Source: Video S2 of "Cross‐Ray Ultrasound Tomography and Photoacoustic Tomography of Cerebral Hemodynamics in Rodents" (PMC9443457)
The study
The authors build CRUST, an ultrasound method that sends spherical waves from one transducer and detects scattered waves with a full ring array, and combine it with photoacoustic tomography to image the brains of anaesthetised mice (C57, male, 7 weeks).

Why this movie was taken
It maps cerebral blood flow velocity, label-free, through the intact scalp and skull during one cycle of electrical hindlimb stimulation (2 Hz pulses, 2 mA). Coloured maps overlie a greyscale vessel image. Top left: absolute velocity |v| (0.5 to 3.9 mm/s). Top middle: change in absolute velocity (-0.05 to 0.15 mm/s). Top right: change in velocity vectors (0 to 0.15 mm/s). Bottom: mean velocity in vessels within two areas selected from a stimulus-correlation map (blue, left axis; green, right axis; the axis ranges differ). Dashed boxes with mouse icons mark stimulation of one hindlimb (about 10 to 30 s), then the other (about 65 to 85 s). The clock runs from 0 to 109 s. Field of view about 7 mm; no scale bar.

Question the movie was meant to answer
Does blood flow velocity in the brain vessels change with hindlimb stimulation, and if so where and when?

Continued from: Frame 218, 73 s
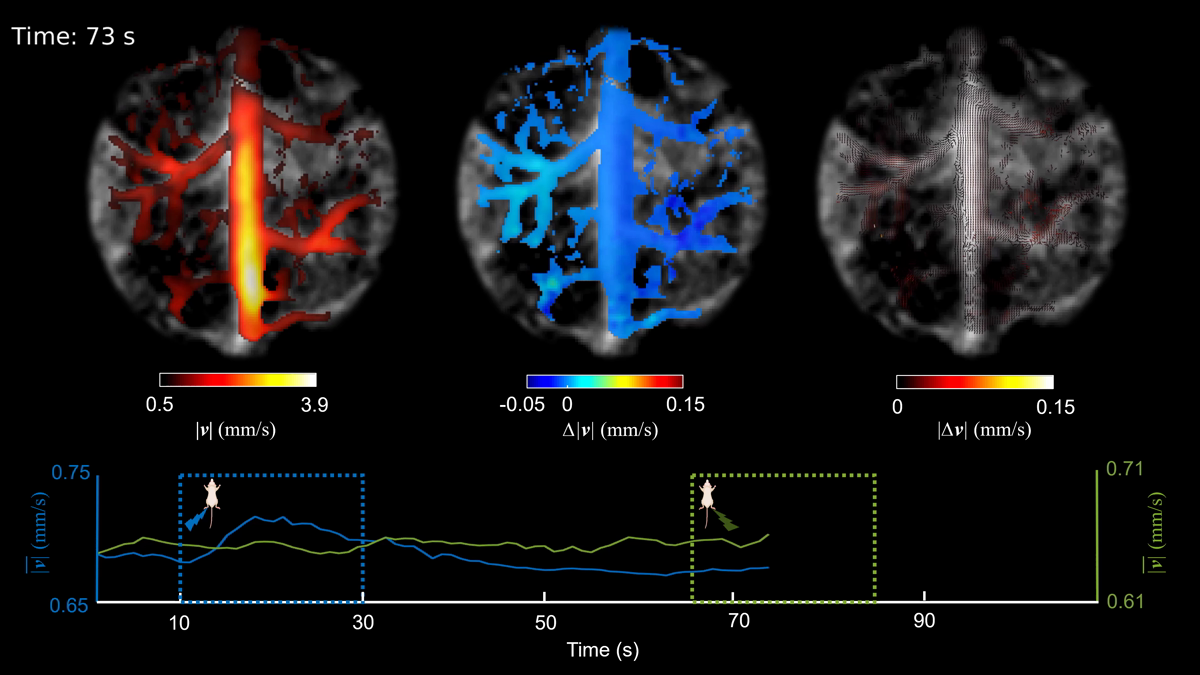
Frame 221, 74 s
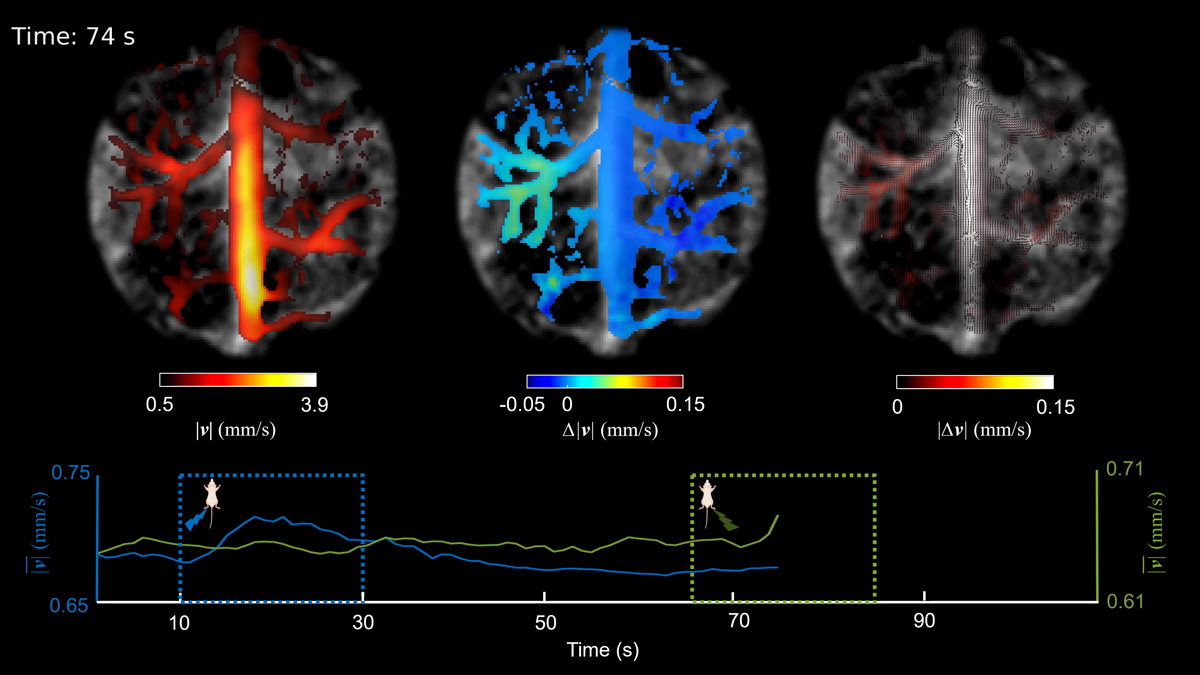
The cortex opposite the second limb is now mounting a hyperaemic response: the second area's mean jumps from about 0.661 to 0.675 mm/s in a second, well past the 0.66 mm/s of the earlier spontaneous crests. Vasomotion or noise now explains this poorly. The response is late: the mean turned upward five to six seconds after the first shock and left its earlier range at about eight, against roughly one and four seconds on the first side, but it now climbs faster than the first area did. In other mice, anaesthesia slows neurovascular coupling (PMC8270975), yet this same animal responded sooner on the first side, so a change in anaesthetic depth or in the effective stimulus is a guess.

The rostral tributary tree gains up to about 0.04 to 0.05 mm/s, most in its lateral branches and least in the stem joining the sinus, while change vectors strengthen along the same vessels. The caudal cluster of the same hemisphere speeds up with it, up to about 0.04 to 0.05 mm/s at its centre, so the response probably reaches beyond one vein. Dilating arterioles are probably feeding extra blood into the peripheral branches, where it is not yet conspicuous in the faster stem. The neighbouring sinus flank barely gains. The first hemisphere stays slow, near 0.677 mm/s, so the rise is local and a surge in systemic pressure is unlikely.

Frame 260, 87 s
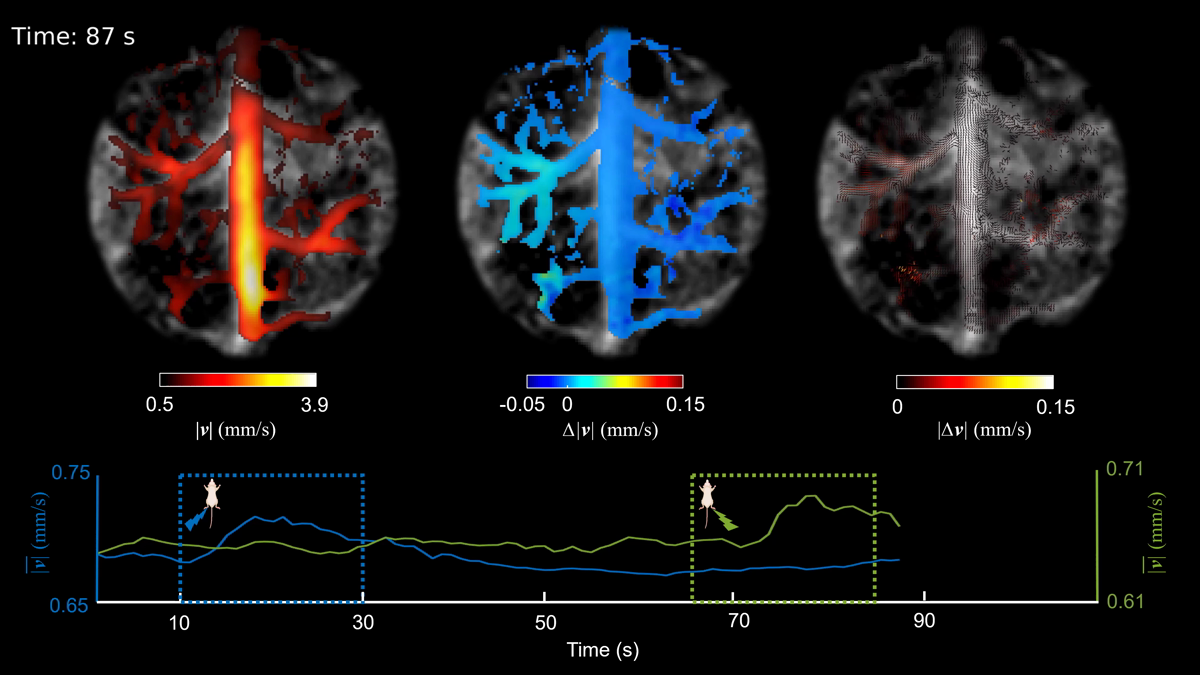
The cortex opposite the second limb reaches peak hyperaemia and then partly relaxes before the shocks end, much as the first side did. The second area's mean climbs to about 0.69 mm/s by 78 s, some 6% above rest. It slips to about 0.68 by 80 s, holds roughly there, then falls to about 0.668 by 87 s, after the shocks stop. Its climb lasts about as long as the first area's, so the two time courses differ mainly in the late start, whose cause the movie does not show. Adaptation again may trim the response before arterioles regain tone.

The rostral tributary's lateral branches gain most, averaging about 0.04 mm/s with spots to 0.08 near 77 s and fading to about 0.01 to 0.03 by 87 s. The caudal cluster stays fast throughout, by about 0.015 mm/s on average, so it probably shares the response, although its large, scattered change vectors suggest that flow direction there is poorly measured. The rostral stem gains less than 0.01 mm/s even at the peak, so a lag between branches and stem explains little. The sinus flank beside it gains only about 0.004 mm/s, in step with the branches. Extra blood may leave by other routes, or overlapping pial arteries may contribute to the branches.

The first area's mean creeps up to about 0.682 mm/s, near its pre-stimulus low, favouring a long undershoot over the lasting baseline shift I considered at 64 s, though slow drift remains possible.

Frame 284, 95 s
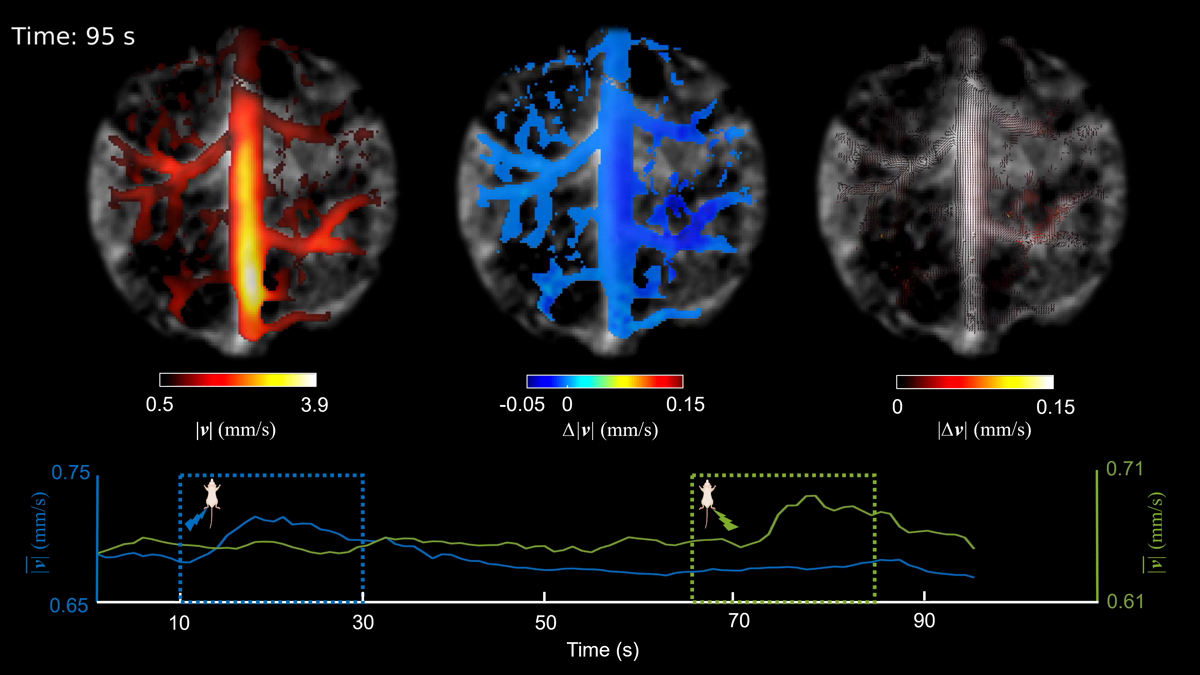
The cortex opposite the second limb returns to rest within about ten seconds of the last shock, as dilated arterioles there probably regain tone. The second area's mean drops to about 0.663 mm/s by 89 s, pauses until about 93 s, then falls to about 0.652, inside its pre-stimulus range. The rostral tributary's lateral branches keep about 0.01 mm/s through the pause and lose it by 95 s, with no clear undershoot yet. The caudal cluster of the same hemisphere loses most of its gain by 91 s, as expected if it took part in the response. The first side showed a similar pause before its final fall.

The first hemisphere slows again: its mean slips from about 0.683 to 0.672 mm/s by about 92 s and ends near 0.67, while the large tributary's branch point runs about 0.02 mm/s below rest and the neighbouring sinus flank about 0.01. This weakens my 87 s case for a recovering undershoot; slow baseline drift, or a small shared lift during the second shocks that has now ended, fits as well. Slowing in the sinus suggests reduced outflow from that side, but velocity alone cannot prove it.

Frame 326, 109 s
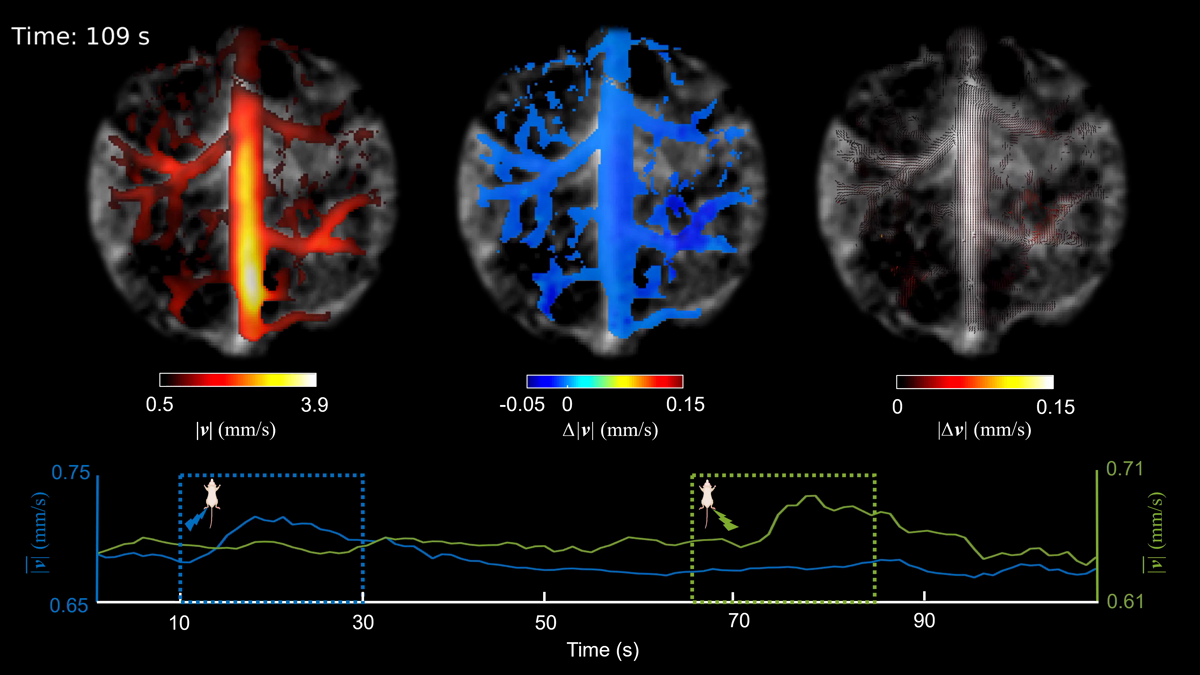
The cortex opposite the second limb has passed its resting level and now fluctuates at or slightly below it. The second area's mean falls quickly to about 0.645 mm/s by 97 s, partly recovers to about 0.65 near 102 s, dips to about 0.64 around 107 to 108 s and ends near 0.643. These dips go slightly below its earlier low of about 0.647, so a weak post-stimulus undershoot is possible, but vasomotion explains them about as well. The rostral tributary dips only about 0.007 mm/s below rest near 107 s, and the caudal cluster about as much.

The first hemisphere fluctuates as a unit. Its sinus flank, rostral tributary and large-tributary branch point all recover partly by about 101 s, when the first area's mean reaches 0.68 mm/s, and all slow again by about 106 s, the branch point most, at nearly 0.02 mm/s below rest. The sinus slows along with the tributaries, so reduced outflow from that side remains possible. Because the other hemisphere's veins dip at nearly the same time, a small shared influence such as arterial pressure, breathing or measurement drift may also contribute.

Across this single cycle, each limb's shocks speed flow mainly in the opposite hemisphere, consistent with neurovascular coupling; repeats would test the delay and undershoots.

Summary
The anaesthetised mouse cortex receives blood through pial arteries and drains it through cortical veins, probably into the midline superior sagittal sinus. Active neurons and astrocytes are known to relax arteriolar muscle, raising local flow; here only blood velocity is seen, mostly in presumed veins.

At rest (0 to 10 s), mean velocity in the selected areas was about 0.69 and 0.65 mm/s. During the first limb's shocks, tributaries in the opposite hemisphere and the adjacent sinus flank sped up. The first area's mean held a plateau near 0.716 mm/s from 18 to 21 s, then fell before the shocks ended. It reached resting values by about 36 s and stayed slightly below them from about 43 s.

The second limb's shocks (about 65 to 85 s) produced little until roughly 71 to 73 s. The other hemisphere's rostral tributary then sped up, together with a small caudal cluster, and the second area's mean peaked near 0.69 mm/s at 78 s. It was back at rest by 95 s and near or slightly below rest at 109 s.

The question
Yes: velocity changes with hindlimb stimulation, mainly in the hemisphere opposite the stimulated limb. At 18 s the large tributary's branch point has gained up to about 0.09 mm/s while the other hemisphere stays near baseline. By 77 s lateral branches of the other hemisphere's rostral tributary have gained about 0.04 mm/s on average, while the first hemisphere stays slow. The area means rise about 4 to 6%, and both responses decline before stimulation ends.

The movie answers where and when clearly for this cycle, but only partly shows that the effect is reliable: there is one trial per limb, and the areas were chosen by stimulus correlation. The authors' companion recording with scalp and skull removed shows the same switch of sides. Velocity alone cannot establish volume flow or its neural cause.

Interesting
1. The second response turns upward five to six seconds after its shocks begin and leaves its earlier range at about eight, against roughly one and four for the first. In the skull-removed recording the second response rises within about three seconds, and the first peaks near 28 s instead of 18 to 21 s, so neither timing is fixed. Anaesthetic depth or electrode contact may differ. I am confident of the delay here, but not of its cause. Randomised limb order, with simultaneous electrophysiology, would test it.

2. The first hemisphere's large-tributary branch point, where the gain was greatest, stays about 0.01 to 0.02 mm/s slow from about 43 s to the end, apart from a partial recovery during the second shocks and another near 101 s; its sinus flank follows the same course. This could be arteriolar constriction, venous distension or local drift. The skull-removed recording shows no clear lasting undershoot in its first area. I am moderately sure the slowing is real, but unsure that it is an undershoot. Sham cycles, longer rest periods and vessel-diameter measurements would separate these.

3. The sinus flank facing the first response gains about 0.04 mm/s, but the flank facing the second gains only about 0.004, and the second tributary's stem less than 0.01 although its lateral branches gain ten times the sinus change. The caudal sinus changes little at 18 s. Laminar streaming, unequal drainage or overlapping arteries could contribute, as could spatial smoothing. I am fairly sure of the asymmetry and unsure of its meaning. Repeated trials with higher-resolution flow profiles across the sinus would test it.

